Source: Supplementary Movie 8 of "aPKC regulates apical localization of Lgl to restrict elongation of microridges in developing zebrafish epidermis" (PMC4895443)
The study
The authors film and stain the periderm, the outermost epidermal layer, of the head of zebrafish embryos. They ask whether proteins that set apical-basal cell polarity, including the kinase aPKC, affect microridges, which are short, laterally extended actin protrusions on the apical cell surface that form a maze-like pattern.

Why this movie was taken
It is part of a set of live recordings comparing wild-type and aPKC-deficient embryos at different ages. Here the embryo is a has/apkc mutant (aPKCλ/ι), anaesthetised and imaged alive from 27 to 30 hours post fertilization. Peridermal cell clones express LifeAct-RFP, which labels F-actin (shown in white on black). Single panel: a 100 x 75 pixel area cropped from Supplementary Movie 7 and enlarged 3.2 times, so pixels look coarse. Confocal stacks (slices 0.411 µm apart) were taken every 12 min; playback is 6 frames per second. No clock or scale bar is visible in the frames seen.

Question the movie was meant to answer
How do microridges in peridermal cells of this mutant behave over time, and does their form or arrangement change or stay the same?

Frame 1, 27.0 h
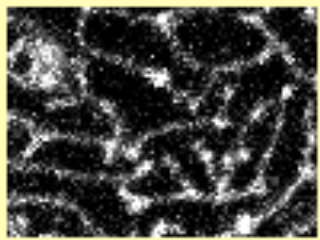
The periderm is the embryo's outermost epithelial sheet, and its flattened cells build microridges, low, laterally extended folds of apical membrane supported by actin. In zebrafish periderm generally, microridges start as small actin-rich projections that coalesce and elongate (PMC7535935), and they help organise the glycan layer on the skin (PMC6704121). aPKC normally acts with partner proteins at the apical domain to keep apical and basolateral identities apart and to exclude basolateral factors such as Lgl. This mutant lacks functional aPKCλ/ι, so the movie tests whether ridge form and arrangement stay stable or remodel without it.

At 27 h, the cell surface already carries extended actin structures: LifeAct marks long, curved ridges that meet at junctions and partly enclose actin-poor membrane. Shorter rods and dots lie among them, some attached to a longer ridge like side branches, so long and short forms coexist. In the wild-type crop of the same age, by contrast, most structures are still separate dots and short rods. The thick cell borders lie outside this crop, so its lines are ridges on one cell's apical face. F-actin is uneven along them, with dense foci at several junctions and tips, possibly sites of assembly or where filaments overlap. A diffuse actin-rich patch with a dark centre, toward the cell's left border, may be a local cortical accumulation. One frame cannot show whether ridges are growing, fusing or breaking.

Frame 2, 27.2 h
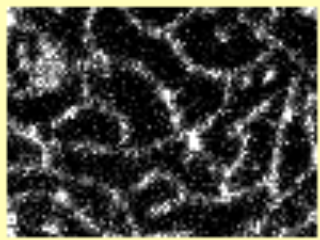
Without aPKCλ/ι, the peridermal cell still rearranges its ridge network, joining some ridges and breaking others within about 12 minutes. In the centre, a descending ridge and its side branch, which earlier met above an arched ridge, now appear to converge on that ridge at an intense F-actin focus, closing the gap between them. To the right, several separate dots and short rods have given way to a nearly continuous curved ridge, consistent with end-to-end joining. Below, two neighbouring rods seem to have linked into an arch while the actin-rich corner beside them opened, leaving a separate short rod.

Local actin assembly and turnover, perhaps with cortical tension drawing ridges together, probably drive these exchanges; the bright focus may mark joining or simply overlapping filaments. The diffuse actin patch has dimmed and lost its clear dark centre. Long ridges near the right persist, so remodelling is selective. Matching ridges across a 12-minute gap remains tentative, because in wild-type zebrafish larvae ridges bend, break and connect in recordings taken every two minutes (PMC4309568).

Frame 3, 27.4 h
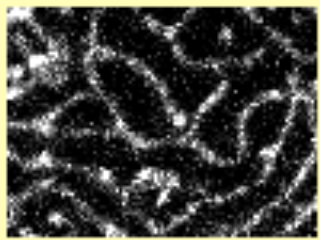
The mutant cell's microridge network keeps exchanging connections. The intense F-actin focus where ridges converged is no longer there, and the descending ridge now ends in a dense actin knob just short of the arched ridge, so the earlier joining was either brief or only close apposition. From that site, an actin-rich segment now continues the arched ridge to the right, perhaps built partly from the focus's filaments. The side branch above has separated from the upper ridge and has a free end.

Further right, the curved ridge swaps partners. Its lower end has let go of the long ridge below and now meets the arch's new right-hand segment, while its upper end appears to reach the long neighbouring ridge. On the left, a looped ridge now runs smoothly into the arch, enclosing an elongated area of actin-poor membrane.

Local actin turnover and cortical tension probably both contribute, though this label cannot separate them. Breaks accompany new links, and long ridges persist without aPKCλ/ι; whether this exchange rate is abnormal requires the wild-type comparison.

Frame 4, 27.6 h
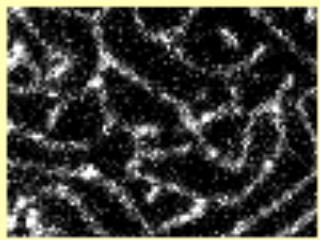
The mutant cell's microridges swap partners: the descending ridge, whose dense tip stopped just short of the arch at 27.4 h, now runs continuously into the arch's former right-hand segment and meets the side branch there. The arch's left limb has lost its link to that segment and ends freely among short rods, opening the loop. A similar exchange occurs farther left, where the horizontal ridge continues into a formerly faint segment while the upper branch has detached. To the right, the curved ridge keeps its lower end on the arch's former right-hand segment and stays clear of the long ridge below. Its upper end remains joined to its long neighbour, but the junction that linked this pair to the outermost ridge has split.

Because breaks lie beside new joins, ridges probably contact, fuse and then separate along a different axis, through local actin assembly and severing, perhaps with cortical tension. The dense tip may have been a growing or contacting end, though this is a guess. An isolated dot above has become a short rod, suggesting elongation or reorientation. Without aPKCλ/ι, long ridges still form, but their connections stay labile.

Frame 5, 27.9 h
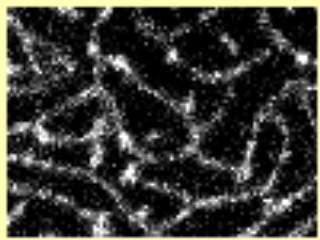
The mutant cell continues to rewire its microridges, and this interval favours end-to-end joining. On the left, the horizontal ridge, whose right end was free at 27.6 h, now closes a loop: its left part meets the short rod above, which continues up to the descending branch, while its right end thickens with F-actin and approaches that branch. A new actin-rich spur points down from this end toward the long ridge below, where the intense focus has gone. The spur may have drawn on that actin, but new assembly is equally possible.

In the centre, the branch lengthens through former rods to reach the main descending ridge, while their link to the ridge below breaks, leaving a compact actin cluster. To the right, the curved ridge's protruding tip extends and rejoins its outer neighbour, so that split was short-lived.

Short rods thus appear to serve as building pieces for longer ridges, probably by actin assembly at their ends. The long lower ridge keeps its course, so ridges can persist without aPKCλ/ι while their junctions turn over.

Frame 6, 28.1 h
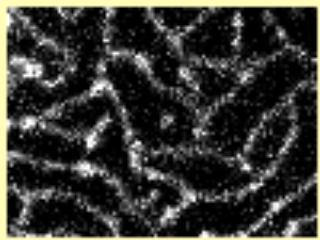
The mutant cell's microridges swap partners again, partly reversing the last interval. The descending branch, which had reached the main descending ridge, now turns through the former compact actin cluster into the ridge below. Only a faint, broken actin line remains toward its previous partner. The cluster, left when that link broke, therefore probably served as a reattachment site.

On the left, the newly closed loop reopens: its dense right end is now a distinct rod, free of the descending branch. The downward spur is gone, and an F-actin focus has appeared on the long lower ridge where it pointed, so the spur may have merged there, although retraction with separate local assembly would look similar.

Above, the side branch has lengthened toward the upper arc, while the main descending ridge has lost actin near its former dense knob. Growth and thinning thus occur together, consistent with local actin turnover. The long lower-left ridge persists, so without aPKCλ/ι the network changes connections without collapsing.

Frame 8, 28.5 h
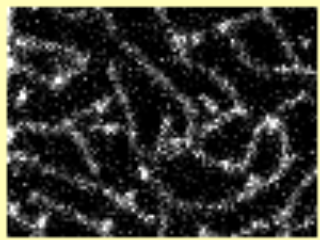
The mutant cell's microridges now break at an old three-way junction and rejoin elsewhere. The junction where the descending branch met the upper and left-hand ridges comes apart first. The descending branch keeps a free upper end, while the left-hand ridge is cut short and then grows back to nearly touch its side. The upper ridge continues into the main descending ridge, which has regained the F-actin it had lost and reaches the central ridge cluster.

Small pieces again seem to be incorporated. The isolated actin dot in the centre lengthens into a rod, then merges with that cluster. On the left, a detached rod probably joins the fork, which now sends a limb toward the long lower ridge. To the right, the curved ridge and its long neighbour, already joined at their upper ends, tighten into a hairpin with a dense F-actin focus at its bend. The curved limb's lower end, free at 28.3 h, joins an arc running from the central cluster.

Local assembly and severing remain the likely cause, perhaps with membrane tension deciding which links survive. Ridges stay long without aPKCλ/ι, so junctions, rather than ridge formation, look most labile.

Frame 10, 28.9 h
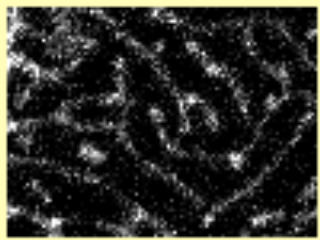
The mutant cell's microridges keep trading segments, and some links last only about one frame interval. The descending branch first fuses with the upper ridge at a dense F-actin junction, then separates and has a free upper end again. Meanwhile two left-hand ridges attach to its side, and its lower end runs into the left limb of a V-shaped lower ridge.

In the centre, the actin cluster resolves into a rod. It joins the descending branch's lower end, then pulls clear as part of a separate U-shaped ridge. The side branch loses its upper link and its short foot; that foot, or actin from it, now hooks onto the main descending ridge. On the left, the fork's dense limb tip is stranded as an isolated patch, so breakage can also create short pieces. Toward the cell's left border, diffuse F-actin builds up again beside the upper ridge, where the patch seen at 27.0 h had faded. Ridges elsewhere gain no such haze, so this is probably a local cortical accumulation.

The outer ridge straightens as the hairpin opens, perhaps under cortical tension. Contact alone probably does not stabilise a junction; local actin severing and assembly may decide which survive. Long ridges still form without aPKCλ/ι.

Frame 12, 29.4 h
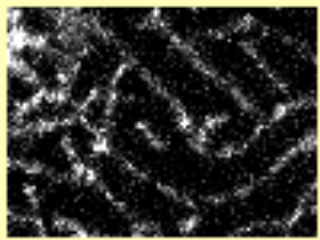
The mutant cell's microridges keep exchanging partners, and actin-rich fragments are probably built back into ridges. On the left, the isolated actin patch left by the fork first thins into small pieces. A rod then appears there and runs into the right-hand part of the long lower-left ridge, whose other part now ends freely. Even this ridge, which I earlier called persistent, can therefore be cut and rejoined.

In the centre, the U-shaped ridge fuses with the hooked segment at dense F-actin, then sheds its left limb as a separate rod while the main descending ridge takes its place. Above, the upper ridge turns into the descending branch and loses its link to the main descending ridge. The lower and outer ridges briefly form a continuous V with a short foot, which then separates as an actin focus. Toward the cell's left border, the diffuse F-actin spreads further and blurs the ridges there, although ridges elsewhere stay sharp. This marks a regional cortical response, or a locally tilted surface, rather than a change across the whole cell.

The dense actin at fusion sites fits filament overlap or local assembly, with severing probably resolving each junction. Long ridges remain without aPKCλ/ι, so breakage and joining appear roughly balanced here.

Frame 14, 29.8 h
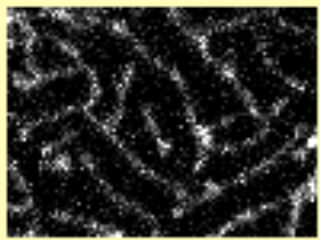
The mutant cell's ridges still trade partners at this late stage, and the descending branch goes through a complete exchange. It first shares a three-way junction with the upper ridge and the main descending ridge, while its lower end stands clear of the lower V. It then lets go above, leaving those two joined, and its lower end meets the V's left limb. Thus fusion can precede separation along a new axis, as inferred earlier.

On the left, the dense, diffuse F-actin gives way to thinner, discrete ridges, one curving smoothly into the left limb of the V. Ridges in the centre keep their sharpness and much of their brightness meanwhile. Cortical filaments may therefore have been reorganised into ridges, though a local tilt of the surface could contribute. To the right, the long diagonal ridge extends from its free end to join the lower arc, whose former extension breaks away; a short side limb then projects near this new junction. The foot of the lower V reattaches, then is shed again as an actin focus.

The central free rod survives throughout, so a nearby ridge does not guarantee fusion. Local assembly and severing probably still drive this turnover, which shows no clear slowing without aPKCλ/ι.

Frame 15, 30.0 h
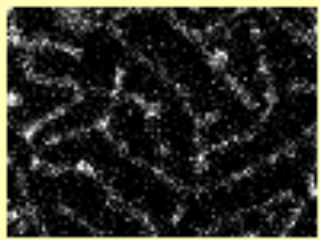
The mutant cell is still exchanging ridge partners in the last interval of the recording. On the left, the horizontal ridge and the branch below it both let go of the ridge that curved into the lower V and join each other as a hairpin, leaving the upper ridge with a free end. The short faint rod beneath lengthens to meet the descending ridge at a new, actin-dense three-way junction. The isolated F-actin patch is replaced by a segment continuous with the neighbouring ridge. Stranded material may be reused, but new assembly is as likely, because actin in wild-type ridges turns over within minutes (PMC4309568).

In the centre, the free rod gives way to a dot below and a dense segment above, which now appears weakly linked to the side of the descending ridge. The rod's independence therefore probably ends here. To the right, the long diagonal ridge releases the lower arc, which continues into the former side limb and meets the main descending ridge near its foot.

Without aPKCλ/ι, then, ridges stay long but keep breaking and rejoining across these three hours, probably through local actin turnover. They do not settle into a fixed pattern here, whereas ridges in the wild-type crop hold their positions better by this age. The dimmer label in these last frames makes faint links harder to judge.

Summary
The periderm cell folds its apical membrane into actin-supported microridges. In this aPKCλ/ι mutant they form a changing network on a single cell's surface. At 27.0 h, LifeAct already marks long, joined ridges among dots and short rods. From 27.2 h, ridges repeatedly join, break and swap partners, often between frames 12 minutes apart. At 27.6 h, the main descending ridge joins the arch's former right-hand segment while the left limb lets go. At 27.9 h, rods extend a branch, but by 28.1 h it has switched to the ridge below. Between 28.5 and 29.4 h, fragments are shed and some are apparently rebuilt into ridges. At 29.8 h, a three-way junction has resolved along a new axis, and exchange continues at 30.0 h. Near the cell's left border, diffuse F-actin fades after 27.0 h, returns to a maximum at 29.4 h, and gives way to discrete ridges by 29.8 h.

Local actin assembly and severing, perhaps with cortical tension, probably drive this turnover; the F-actin label alone cannot separate them. Other work links Arp2/3 activity to ridge maintenance (PMC6704121) and non-muscle myosin II to ridge fusion and fission (PMC10238495), although blocking myosin II did not change ridge length in older larvae (PMC4309568).

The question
The mutant cell's microridges remain long, but their arrangement changes throughout: links made or lost at 27.6, 27.9, 28.1 and 29.8 h show both fusion and breakage. Their overall form does not shift clearly. Isolated short pieces, free ends and junctions fluctuate without a trend, while the label dims by about half, so late faint links are uncertain. Ridge outlines overlap from frame to frame by about 57% in both halves of the recording, against roughly 36% by chance.

The wild-type crop from 27–30 h behaves differently. It starts as dots and short rods, which decline as long ridges form, and its frame-to-frame overlap rises from about 54% to 70–80%, even with noise added to match the mutant. The mutant thus has long ridges earlier and, in this crop, does not settle in the same way. This fits the reported role of aPKC in restricting ridge elongation through Lgl and myosin II (PMC6704121). These are single crops from one embryo each, so embryo stage and cell differences remain possible, and remaining maternal or related aPKC cannot be excluded.

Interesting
1. Wild-type ridges lengthen and become steadier together, whereas the mutant's are long yet keep rearranging. Length alone may therefore not stabilise ridges. Confidence is low to moderate, given one crop each and a dimmer mutant. Measure ridge length and link lifetime in many cells at matched brightness and stage, with a keratin marker, because keratins stabilise microridges in wild-type skin (PMC7535935).

2. Diffuse F-actin near the cell's left border rises and falls twice, covering about 24% of that area at 27.0 h, 8% at 28.3 h, 43% at 29.4 h and 16% at 29.8 h, while the rest of the crop shows no matching rise. It could be a pulse of cortical actin that feeds ridge building. Confidence is moderate for the local change and low for the link to ridges, because a tilted surface could mimic it. Film a membrane label with LifeAct and a myosin II marker in full stacks, then photoconvert actin in the patch.

3. Free ends and junctions show no trend despite constant exchange, so breaks and joins seem balanced. Paired fission and fusion at contacts could explain this. Confidence is low to moderate, since most events fall between frames. Image at two frames per minute with myosin II labelled, and test whether inhibiting myosin II or Arp2/3 changes joining or breaking first.

